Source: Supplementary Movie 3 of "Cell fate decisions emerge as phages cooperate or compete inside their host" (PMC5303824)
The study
The authors infect E. coli with mixtures of two differently coloured lambda phages and film single cells, to test how phages sharing one host interact and how cell fate is decided.

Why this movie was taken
To follow one phage's DNA inside co-infected cells. The host is MG1655 lacking dam (no DNA methylation) and expressing SeqA-mKO2 (orange, DNA column), which binds fully methylated phage DNA and its first, hemi-methylated copies, but not unmethylated phage DNA or host DNA. Lytic reporters are capsid protein gpD fused to mTurquoise2 (blue phage) or mNeongreen (green phage). Rows a-e are five example cells; columns are overlay with phase contrast, DNA, blue lytic, green lytic. Rows a-c: blue phage methylated, green unmethylated; rows d-e: the reverse. Imaged at 30 °C every 5 min; the clock runs 0-160 min, and 0 is typically 15-20 min after warming to 35 °C. Scale bar value not stated for this movie (2 µm in Movies 1 and 2).

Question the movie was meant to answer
In each cell, what does the labelled phage DNA do over time, which lytic reporter colours appear, if any, and what becomes of the cell?

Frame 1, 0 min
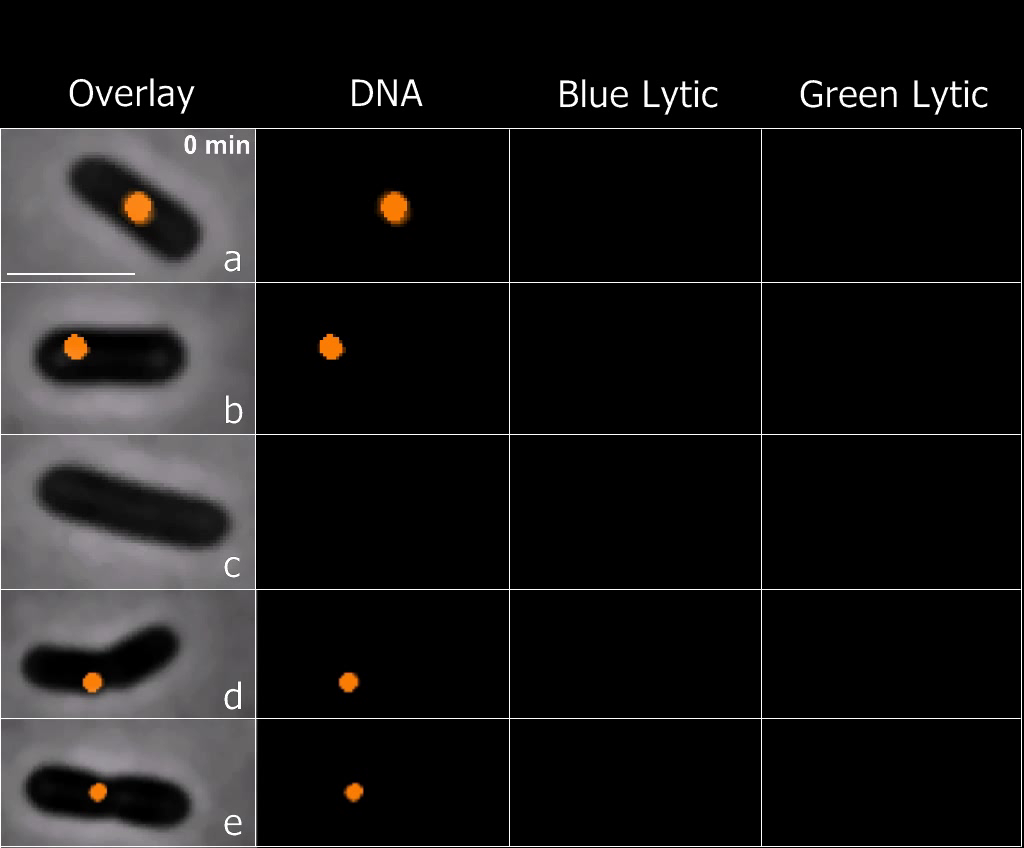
Each of these E. coli is a host that two lambda phages may share. Lambda injects linear DNA that circularises, is transcribed and replicates. The infection then either goes lytic, making capsids and bursting the cell, or lysogenic, with CI repressing the lytic genes and the phage DNA usually integrating into the chromosome. Because the host lacks Dam, methyl groups on the incoming DNA are never renewed. SeqA-mKO2 therefore follows only the two original strands of the methylated phage: one focus can become two when the first replication separates those strands, and later copies stay invisible. The tracked genome belongs to the blue phage in a-c and the green phage in d-e. gpD fusions, made late, report which phage genomes are expressing lytic genes.

At this point infection is early. Cells a, b, d and e each hold a single SeqA focus, so labelled DNA has entered but shows no resolved separation of copies. It lies near mid-cell in a, toward one pole in b, and close to the bend or constriction in d and e, which look like cells preparing to divide. Cell c has no focus; its methylated phage has probably not injected yet. The unmethylated partner cannot be seen. No cell shows gpD signal, so no lytic commitment is detectable, and all five are intact.

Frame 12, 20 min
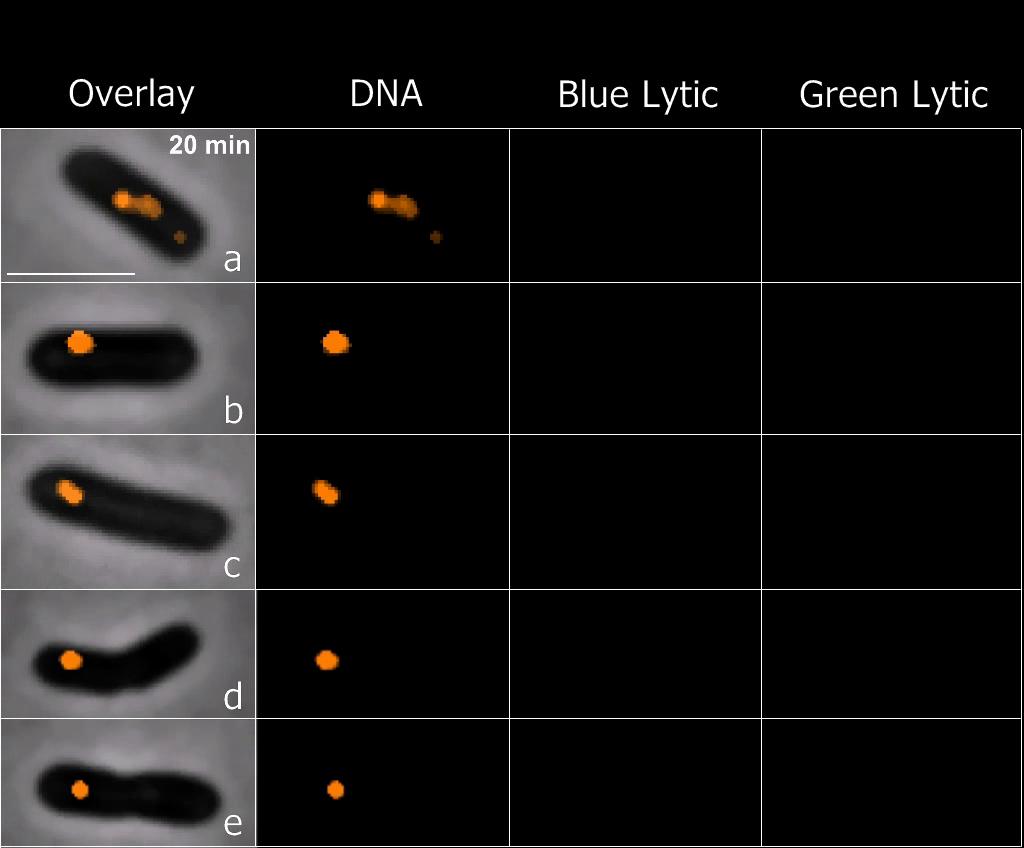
Phage DNA is now inside all five hosts, and in cell a its labelled strands are probably beginning to separate. There, the compact SeqA focus broadens and stretches, then by 20 min becomes a bright focus joined to dimmer material, plus a faint spot toward one pole. Replication would separate the methylated strands this way, but more than one methylated genome, or movement during exposure, could also contribute.

Cell c gains a lasting focus near one pole by 10 min, supporting late injection; the faint spot near its opposite pole at 5 min is too brief to interpret. Its focus is now elongated, perhaps two copies not yet resolved. Cell d's focus looked double at 15 min but is compact again, so separation is unproven. Cells b and e keep single foci; those in d and e now lie within one half of the cell.

The hosts keep elongating, so infection has not halted growth. No gpD is detectable, leaving fate open: late genes may be off, or their product still too scarce to see.

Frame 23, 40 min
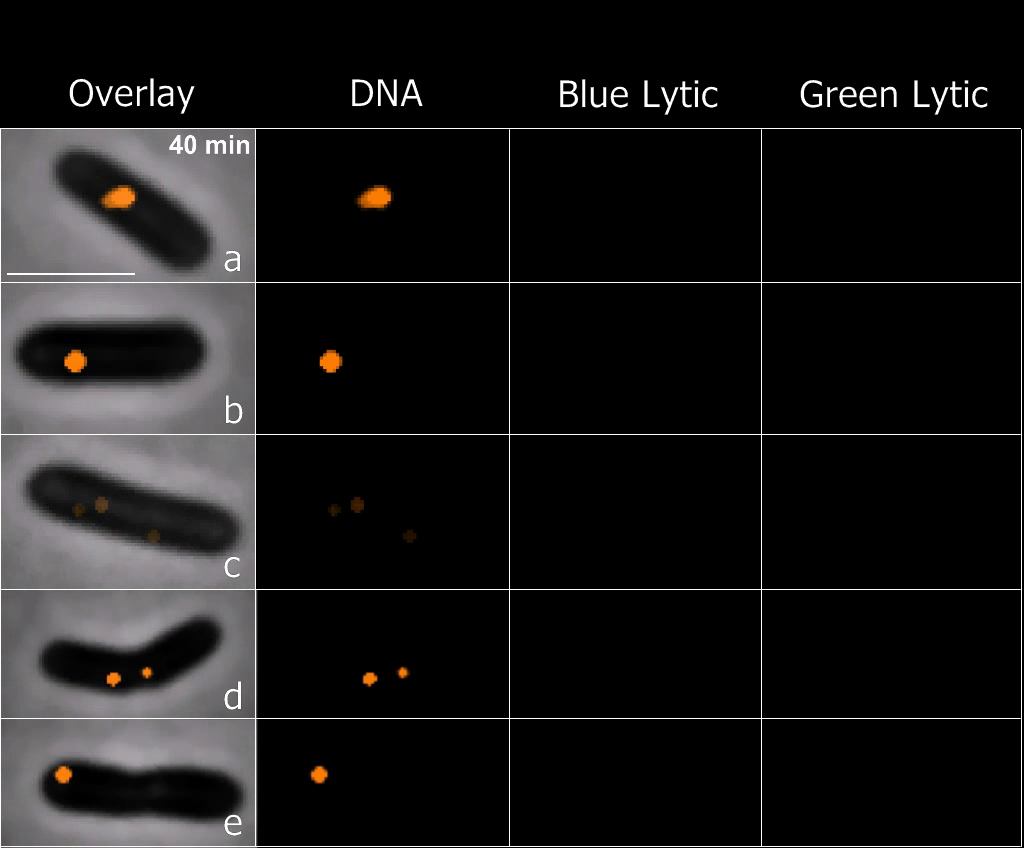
Phage DNA has now replicated in cell d: its SeqA focus stretches into a joined pair at 25 min and stays as two foci from 30 min, as expected when the two methylated parental strands part into hemi-methylated daughters. Both copies lie near the bend, so they have moved only a short way apart.

In cell c the focus dims as it splits, and from 30 min three weak foci persist, two in one half and one farther along. One genome can give only two, so probably at least two methylated phages entered and at least one replicated. The dimming suggests less SeqA per copy, though display scaling may contribute.

Cell a weakens my earlier reading: its labelled DNA regathers into one broad focus, so lasting separation is unproven. Cells b and e keep single foci that shift position, toward the pole in e, without resolved copies. Their unlabelled partner phage could be replicating unseen. Hosts still lengthen slightly, none divides, and gpD remains undetectable, so fate is open.

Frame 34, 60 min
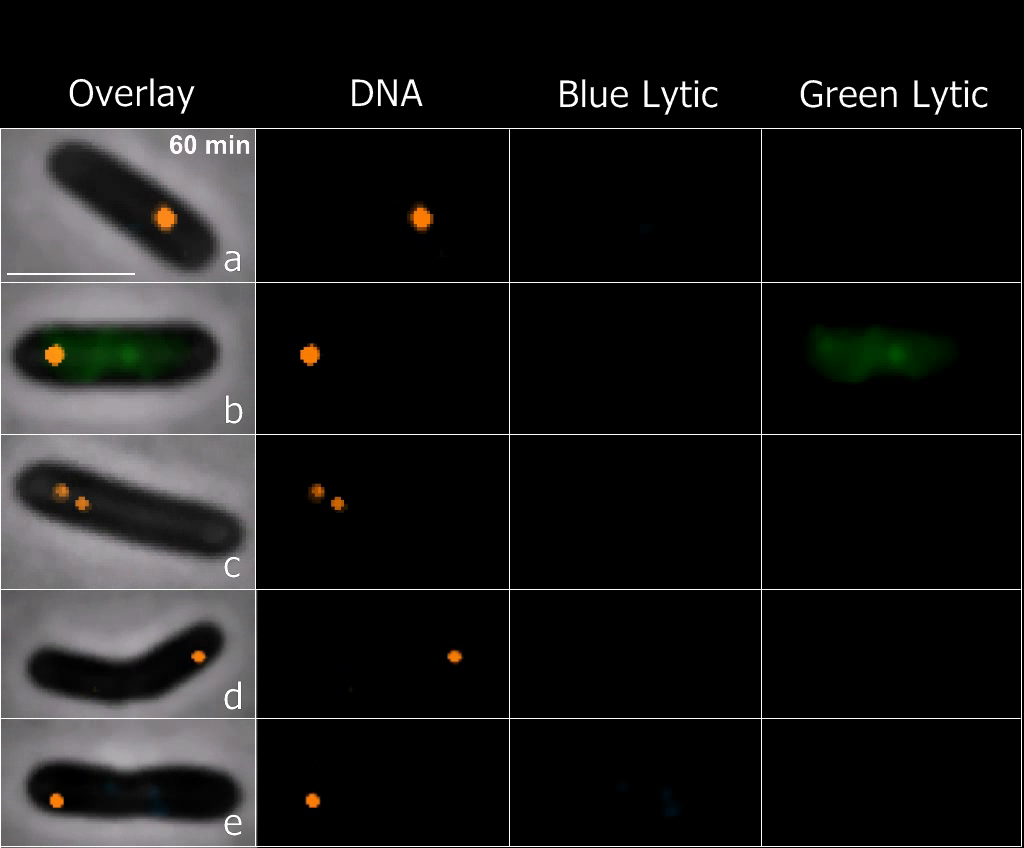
Cell b has started lytic development, driven by the phage we cannot track. gpD-mNeongreen is barely detectable at 50 min and clear by 60, spread through the cell body with a brighter patch near mid-cell, perhaps where capsids or phage DNA gather. The green genomes are therefore expressing late genes and have probably replicated unseen. The methylated blue genome remains a single focus, now nearer the pole, with no blue gpD, so the two phages are behaving differently in one cytoplasm.

Cell e may be following the mirror pattern: very faint gpD-mTurquoise2 near the constriction, from its unlabelled phage, while the green genome stays single.

In cell a the labelled DNA resolves into two foci at 45 and 50 min and into one strong and two weak ones at 55, reviving the case for replication and hinting at more than one methylated genome, although a single focus dominates at 60. A trace of blue gpD, barely above background, appears in a at 60 min. Cell d's copies spread into both halves, then show one at a time; cell c goes from three foci to two. Overlap or drift out of focus probably explains these losses better than DNA destruction. The fates of c and d remain open.

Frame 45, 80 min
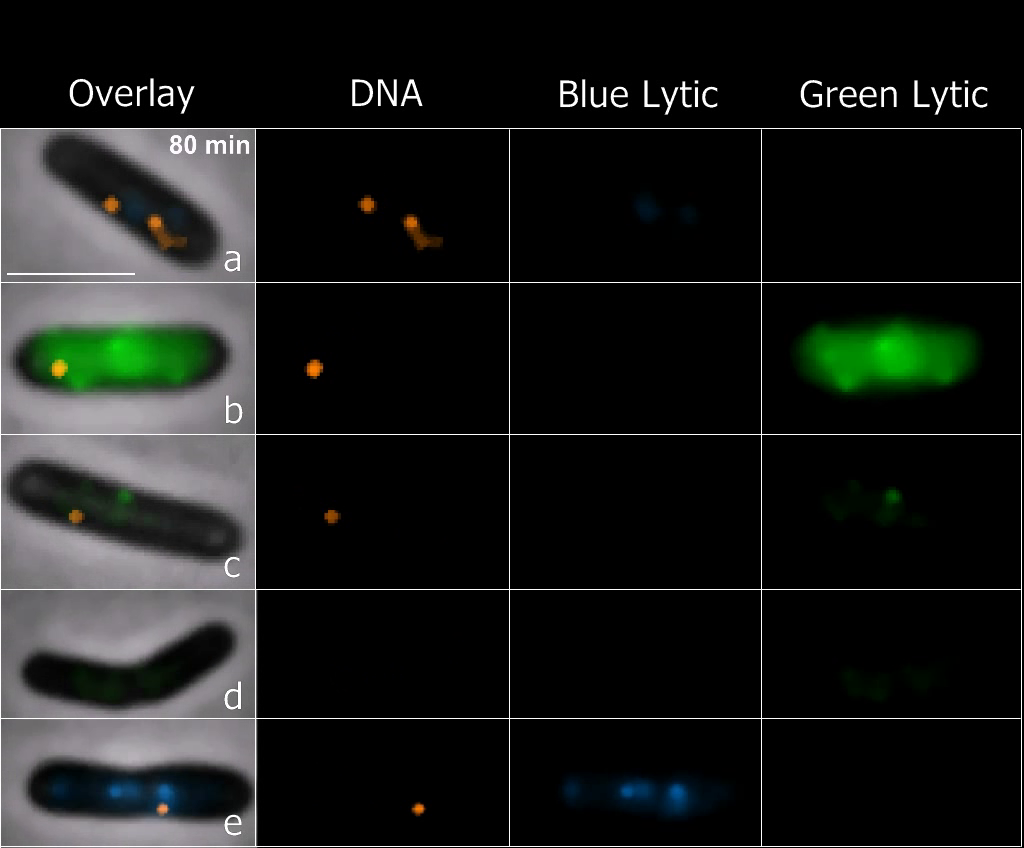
All five hosts are now making capsid protein, so lytic development is under way in each, but with a single phage's reporter visible per cell. In b, gpD-mNeongreen rises steeply to fill the cell, and in e gpD-mTurquoise2 builds into patches around the constriction, confirming the faint start. In both, the tracked genome remains one focus with no gpD of its own. Even in e, where it moves from the pole to beside a gpD patch, it stays silent, so sharing cytoplasm is not enough to activate it.

Cells a and d contrast: their tracked phages, which had separated copies, now yield gpD of their own colour, a patch in a that grows from the trace at 60 min and is unmistakable by 70, and a first faint signal in d at 75. Cell a shows three or more foci at 65 and 70 min, so more than one methylated genome probably entered. In d both copies reappear from 65 to 75 min, supporting focus drift over destruction, then vanish at 80.

Cell c breaks the pattern: its blue DNA apparently replicated, yet only green gpD appears, just detectable at 75 min and clear at 80. Replication alone has not yet brought detectable late expression. No host has lysed.

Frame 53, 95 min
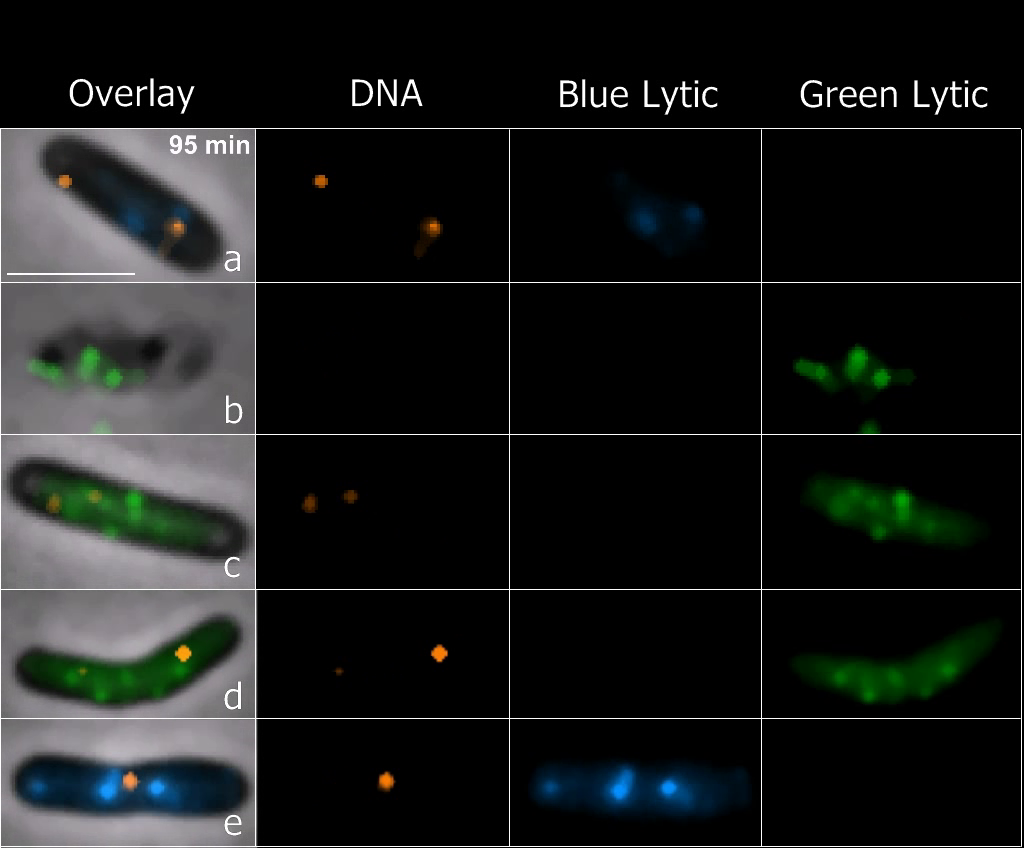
Cell b completes the lytic cycle and bursts between 90 and 95 min, about 45 min after its gpD-mNeongreen was first detectable. It was intact and packed with gpD until then, so collapse within one frame interval fits lambda's known lysis timer: holin suddenly opens the inner membrane, letting endolysin reach the cell wall. Most gpD disperses, probably as free protein and phage particles, and clumps cling to the remnants. The tracked blue genome stayed a single focus to 90 min without blue gpD, so it probably never replicated; its focus disappears with the host.

The other four remain intact as their gpD accumulates. Cell d's green gpD now fills the cell, and its two foci reappear in opposite halves, further supporting drift over destruction. Cell a briefly shows four foci at 90 min, consistent with two or more replicated methylated genomes, while its blue gpD rises slowly. Cell c still makes only green gpD despite multiple blue DNA foci. In e, blue gpD intensifies while the green genome stays silent. Its focus swells and stretches at 85 to 90 min, as touching copies might, then is compact again at 95, so replication is neither shown nor fully excluded.

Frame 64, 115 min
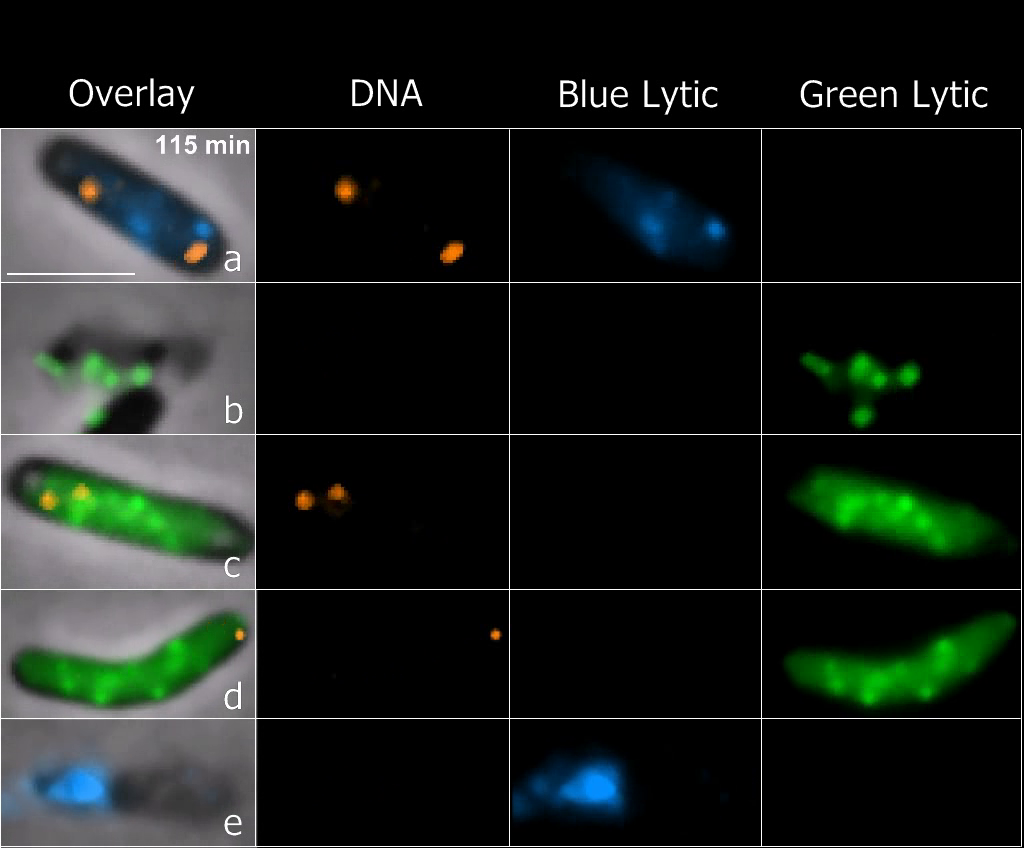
Cell e bursts between 100 and 105 min, about 45 min after its gpD-mTurquoise2 first became faintly visible, nearly the same delay as in b. Two hosts making different phages' capsids keep similar time, as expected if both phages run the same late-gene and holin programme. The capsid protein collapses into clumps beside a pale ghost. Just before lysis, the green genome was still one focus, now dimmer and away from the constriction, with no green gpD. It was probably shut out of replication to the end, as the blue genome was in b.

Cells a, c and d remain intact. In c and d gpD first appeared only around 75 min, but a's blue gpD began about when e's did, at 60 min, and has accumulated far more slowly, so the two hosts are not running at one pace. Green gpD climbs strongly in c and d and forms patches, perhaps assembly sites. Cell c still makes no blue gpD despite at least two blue DNA foci. Foci in a and d keep varying in number, and both of d's copies are visible again at 105 min, so brief absences still fit focus drift rather than DNA loss.

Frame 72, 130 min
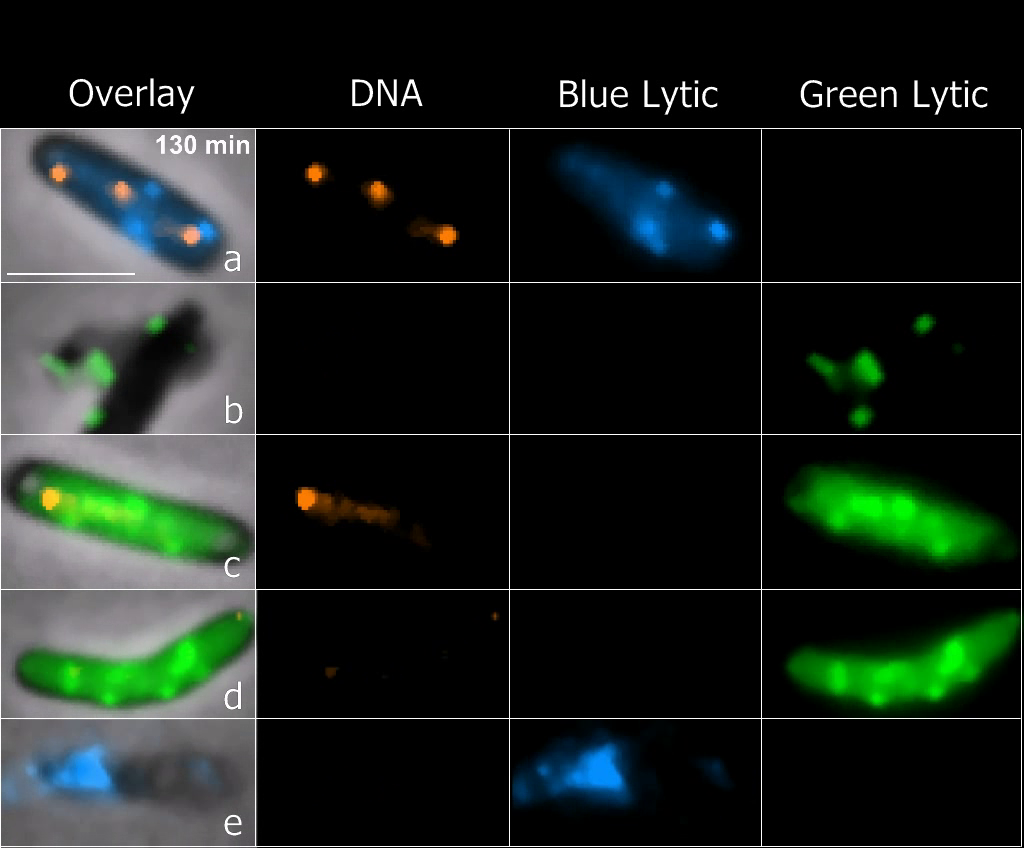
Cells a, c and d stay in late lytic development without bursting. At 130 min, gpD has been detectable for about 55 min in c and d and about 70 in a, beyond the roughly 45-min delay of b and e, so that delay does not hold for every host. Lysis needs holin to reach a threshold, and slower late expression probably postpones it. That suits a, whose blue gpD is only now spreading toward its dimmer pole, better than c and d, which are about as bright with green gpD as b was just before it burst, if the rows are displayed alike.

The mKO2 signal is no longer only compact foci. In c, a dim patch appears far from its two foci at 120 min and by 125 a streak runs along the cell, then one bright focus keeps a tail; a also shows a diffuse strand beside three or four foci. New copies carry no methyl groups, so this is not added labelled DNA. SeqA may be binding loosely, or the signal may not be SeqA: another movie of this study reads the blue phage's lysogenic reporter, cI-mKO2, in the same channel. Reporter bleed-through is unlikely, since equally gpD-bright parts of b and d lack a streak. Cell d's foci vanish at 125 min and return faintly, apart.

An intact neighbour grows across b's remnants, outside that infection.

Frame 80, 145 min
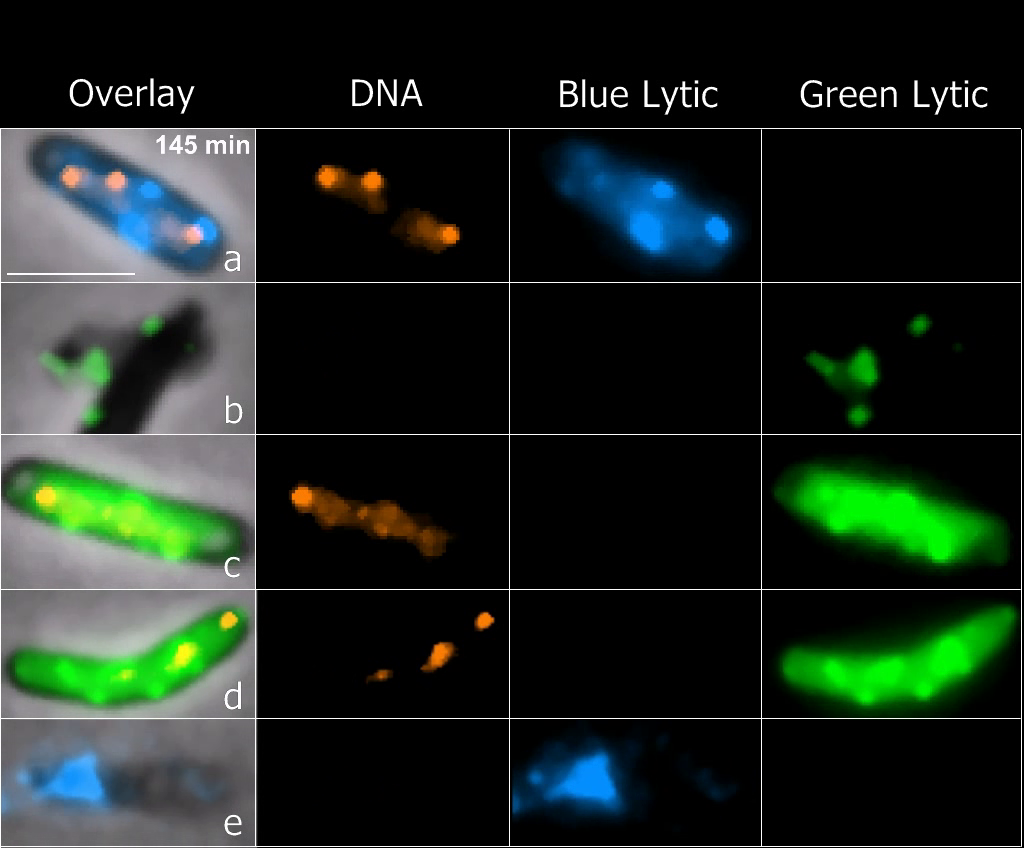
Cells a, c and d hold their lytic products inside, still unlysed about 70 min after gpD became detectable in c and d and about 85 in a. Capsid protein keeps accumulating: a's blue gpD patches strengthen, and c and d fill further with green gpD. Holin has probably not reached its threshold. Cell c still makes no blue gpD.

The mKO2 signal spreads further beyond compact foci. In c it now runs along much of the cell; in a the haze shifts, with one focus swelling at 140 min and shrinking by 145. In d, up to four spots appear by 140 min and three remain, more than one methylated genome can supply. Much of the new signal in c and d overlaps gpD-mNeongreen patches, but bleed-through explains it poorly: comparably bright gpD gave none in d at 125 min, and a's haze largely avoids its brightest gpD.

Three readings remain: extra genomes, SeqA binding or clustering less specifically, perhaps on abundant unmethylated copies, or cI-mKO2 from blue phage trying lysogeny alongside the lytic programme. In other movies of this study, cells making gpD also gain a patchy lysogenic mKO2 signal late. The remnants of b are unchanged, while gpD clumps in e's remnants slowly brighten, perhaps as released protein collects on debris or the fluorophore matures.

